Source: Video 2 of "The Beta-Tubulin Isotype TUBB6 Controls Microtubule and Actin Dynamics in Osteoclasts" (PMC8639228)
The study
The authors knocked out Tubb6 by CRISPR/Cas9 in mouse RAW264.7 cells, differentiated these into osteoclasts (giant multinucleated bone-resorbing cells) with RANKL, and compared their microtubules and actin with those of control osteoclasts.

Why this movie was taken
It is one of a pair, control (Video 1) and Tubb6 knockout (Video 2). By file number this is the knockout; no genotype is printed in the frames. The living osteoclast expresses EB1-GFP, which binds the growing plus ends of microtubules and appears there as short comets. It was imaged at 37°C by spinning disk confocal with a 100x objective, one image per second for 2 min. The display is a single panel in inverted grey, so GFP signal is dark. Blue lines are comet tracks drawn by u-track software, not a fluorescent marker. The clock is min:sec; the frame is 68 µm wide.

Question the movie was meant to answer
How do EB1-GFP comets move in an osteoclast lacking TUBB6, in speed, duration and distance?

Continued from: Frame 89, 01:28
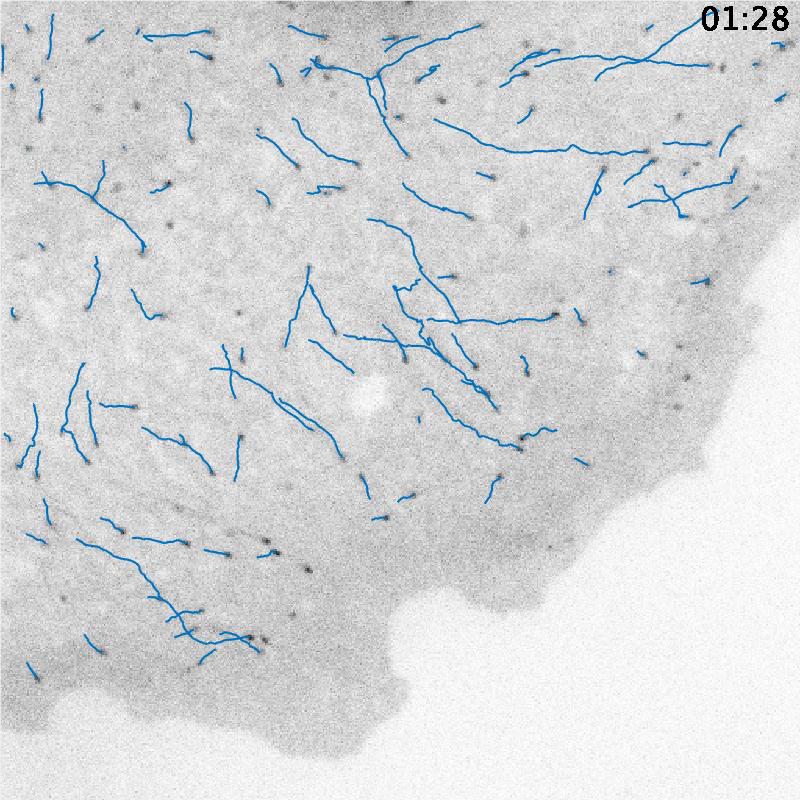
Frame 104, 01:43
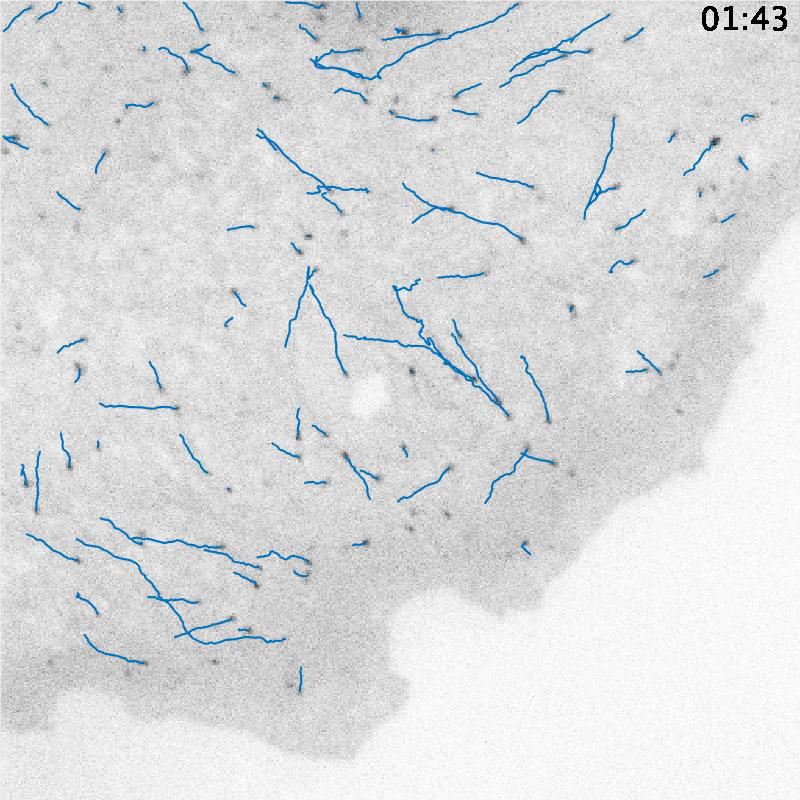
The osteoclast's opposing microtubules meet and mostly carry on growing, while some long tracks end. Left of the vacuole, an outward-growing end ran head-on into an inward-growing one and its track ended. Its comet nevertheless emerged on the far side and kept moving outward, still about 0.2 µm/s, so the "new" track there is the same path relinked. The inward end also continued, slowing to about 0.13 µm/s. In the pair between the vacuole and right margin, the outward end paused for about 4 s after the close approach, losing its track, then resumed from the same spot at about 0.25 µm/s; its partner continued about 3 µm. Steric interference may delay an end, but neither meeting ended growth.

In the lower left, one end slowed markedly about 9 µm inside the edge, so pausing is not confined to the proposed boundary. The 18 µm upper end regained about 0.25 µm/s before its track ended near 01:40. Meanwhile another end added about 3.3 µm roughly parallel to the lower-left margin, and a short new track heads toward the still edge.

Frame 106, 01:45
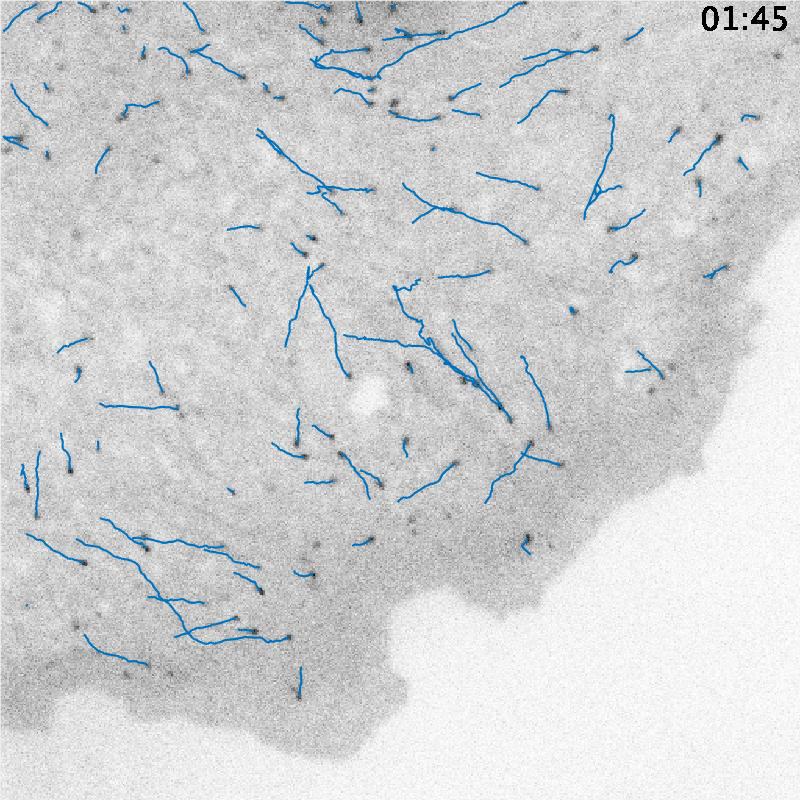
The osteoclast keeps its microtubule array turning over without changing its overall pace. Over 2 s, most persistent EB1 comets advance about 0.4–0.7 µm, still roughly 0.2–0.35 µm/s. Between the vacuole and the lower-right margin, one end grows inward and another outward from where their tracks cross, both near 0.3 µm/s, so crossing here did not leave either one stalled.

Other ends are leaving growth. Right of centre, an end that had grown inward about 9 µm gained almost nothing, and several tracks deeper in the cytoplasm and at lower left vanished. The image darkened meanwhile, so overall fading did not cause these losses; pausing, shrinkage or leaving focus could.

Near the lower edge, the new outward end gained about 0.6 µm and is still growing about 5 µm from the border, so any boundary there does not stop every end on arrival. A comet near the lower-right margin moved inward on a bent path, too briefly to separate growth from jitter. The edge stays still.

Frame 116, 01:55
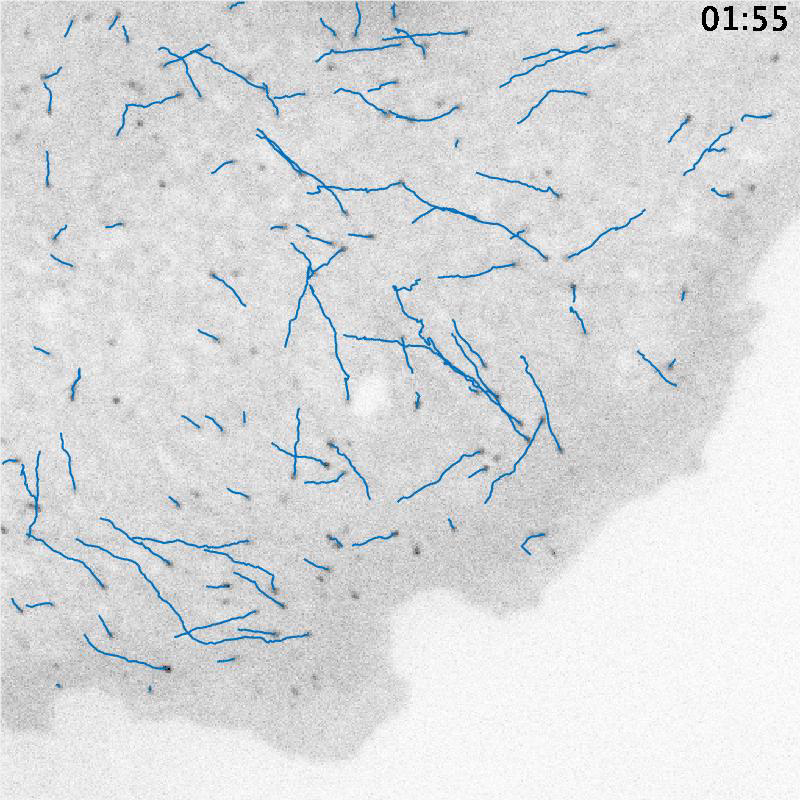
Growth close to the edge again proves brief, while the interior keeps extending. Near the lower-right margin, the bent EB1 comet turned outward and advanced about 1 µm at roughly 0.2 µm/s, so it was a growing end rather than jitter. It then stalled about 4 µm from the edge and faded, probably as its cap shrank, though the image also pales. The outward end near the lower edge vanished within about 2 s of my last note, so it no longer counts against a boundary there.

The outward member of the crossing pair was lost by 01:48, after growing about 4 µm beyond the crossing point, while its partner kept growing inward at about 0.23 µm/s. The crossing itself therefore stopped neither. The stalled 9 µm inward track ended, as expected for a pause.

Most survivors gained 1.5–2.4 µm in 10 s, but one end right of centre grew inward at about 0.4 µm/s and now nears an outward one. New short tracks appear at lower left, behind a still edge.

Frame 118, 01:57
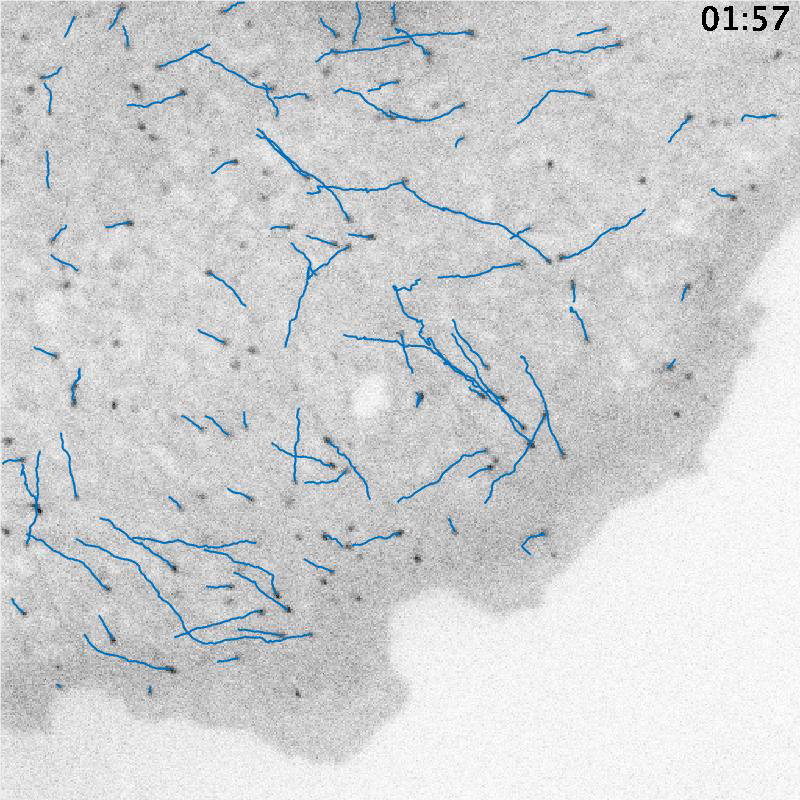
The osteoclast keeps most of its microtubules growing as this near-two-minute record closes. Many EB1 comets gain about 0.4–0.7 µm in 2 s, still around 0.2–0.3 µm/s, though one lower-left end gained only about 0.2 µm. Right of centre, the inward end and its outward opponent have closed to about 1 µm and are both still extending, so near-contact alone has not stopped either. The surviving inward member of the crossing pair has just reached the neighbouring outward track at about 0.3 µm/s.

Near the lower-right margin, the stalled end has not advanced, yet its EB1 spot is visible again. The fading I took for cap loss was therefore not lasting; a pause with some EB1 retained or regained fits better. Along the right margin, untracked spots appear about 3 µm from the still edge, possibly resumed growth, but the image also darkens. Several older tracks, including one beside the vacuole, have ended, so turnover continues.

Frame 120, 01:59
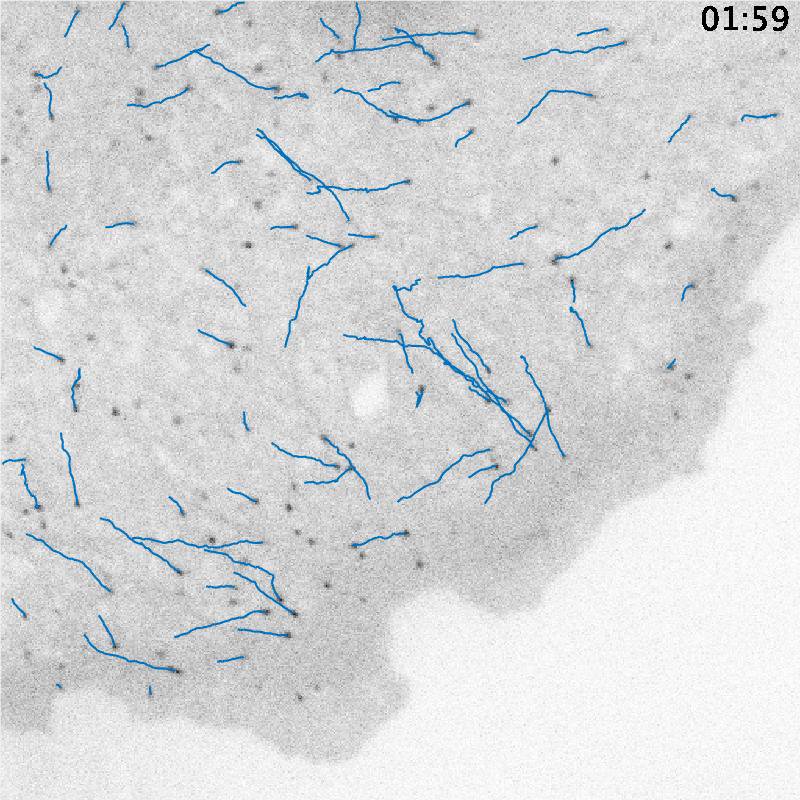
The osteoclast's interior microtubules are still elongating as the record ends, most at about 0.17–0.25 µm/s, while growth at some ends near the margin fails. Near the lower-right margin, the stalled end lost its track and then its EB1 comet while other comets stayed visible, so the pause probably ended in cap loss, not regrowth. The spots I linked to resumed growth at the right margin have not advanced, which weakens that idea.

Right of centre, the outward track ended as the opposing ends met, but its comet is still visible beside the inward one at 01:59. The track loss therefore does not show that either end stopped, and the record ends before they could separate. The inward crossing end passed the neighbouring route at about 0.2 µm/s, but that route's own outward end nearly stopped about 7 µm short of the edge. At lower left, a track over 20 µm long ended while its follower continued; it runs through the crowded crossroads, so it may combine several ends.

Growth here ranges from seconds-long bouts to long runs behind a still edge; attributing any of this to TUBB6 loss requires the control.

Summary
The osteoclast continually renews its microtubules: plus ends add tubulin, pause or shrink, and other ends start growing. EB1-GFP reports only the growing ends, whose number in the whole field stayed roughly steady. At 00:00 dozens of ends were growing, with almost none in the outermost 4 µm and few within 6–8 µm of the lower-left edge; by 00:18 many had extended 4–5 µm. From 00:05 to 00:51, growth near the lower-right margin was often brief, and successive ends were lost or stalled at one place about 4 µm inside the edge. At lower left the belt within 9 µm of the edge instead gained ends, from about 4–6 comets before 01:00 to about 9–12 afterwards, many crossing or leaving a crowded crossroads and some running along the margin. Inward growth ran beside the more frequent outward growth throughout. Opposing ends met at 01:09, 01:28 and about 01:31, and generally passed or soon resumed. The overall pace did not change. The edge barely moved, so this remodelling did not require visible protrusion; it may maintain or reposition the network.

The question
Partly. In this cell, presumed knockout by file number, tracked EB1 comets moved at a median of about 0.2 µm/s, half of them between about 0.17 and 0.25, with some near 0.1 when slowing and a few near 0.4. Detected growth usually lasted about 5–15 s and covered about 1.5–3 µm; some ends kept going for tens of seconds and a few u-track tracks reached 13–20 µm (01:28, 01:39, 01:59). Measured the same way, the single control cell of Video 1 gave about 0.24–0.27 µm/s against 0.20–0.23 here, and shorter average episodes at the main detection settings (about 6–12 s against 7–16 s), with distances similar or slightly shorter. The direction is slower but longer growth without TUBB6. It rests on one cell each, imaged in different cell regions with different comet contrast, and missed detections and linking errors affect duration and distance more than speed. Many cells are needed. Other work from the same project links loss of TUBB6 to actin-ring defects together with altered microtubule dynamics [PMC12509757], so a change is plausible.

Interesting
First, several ends followed the same routes, notably right of the vacuole from 01:07 to 01:59. Older microtubules may guide new ones, or growth may restart repeatedly along a bundle. I am fairly confident of the reuse, not the cause; label whole microtubules together with EB1 and examine bundles by super-resolution microscopy.

Second, ends were repeatedly lost or stalled about 4–5 µm inside the lower-right edge, three of them at nearly the same point (00:08, 00:36, 00:51). Podosome actin might form a local barrier, but interior ends stop too and lower-left ends advanced into the margin, so confidence is moderate for a local site and low for its nature. Image actin with EB1, map pauses against podosomes, and test whether acutely removing podosomes lets ends advance.

Third, growing ends met head-on without lasting arrest: at least three pairs continued in their original directions, one after a pause of about 4 s, although u-track sometimes dropped or exchanged their tracks. The microtubules probably pass over or beside each other. Confidence is moderate; faster imaging with labelled shafts would settle it. The origin of the inward ends, looped microtubules or scattered nucleation, is unknown; track regrowth after nocodazole washout with γ-tubulin and Golgi markers.

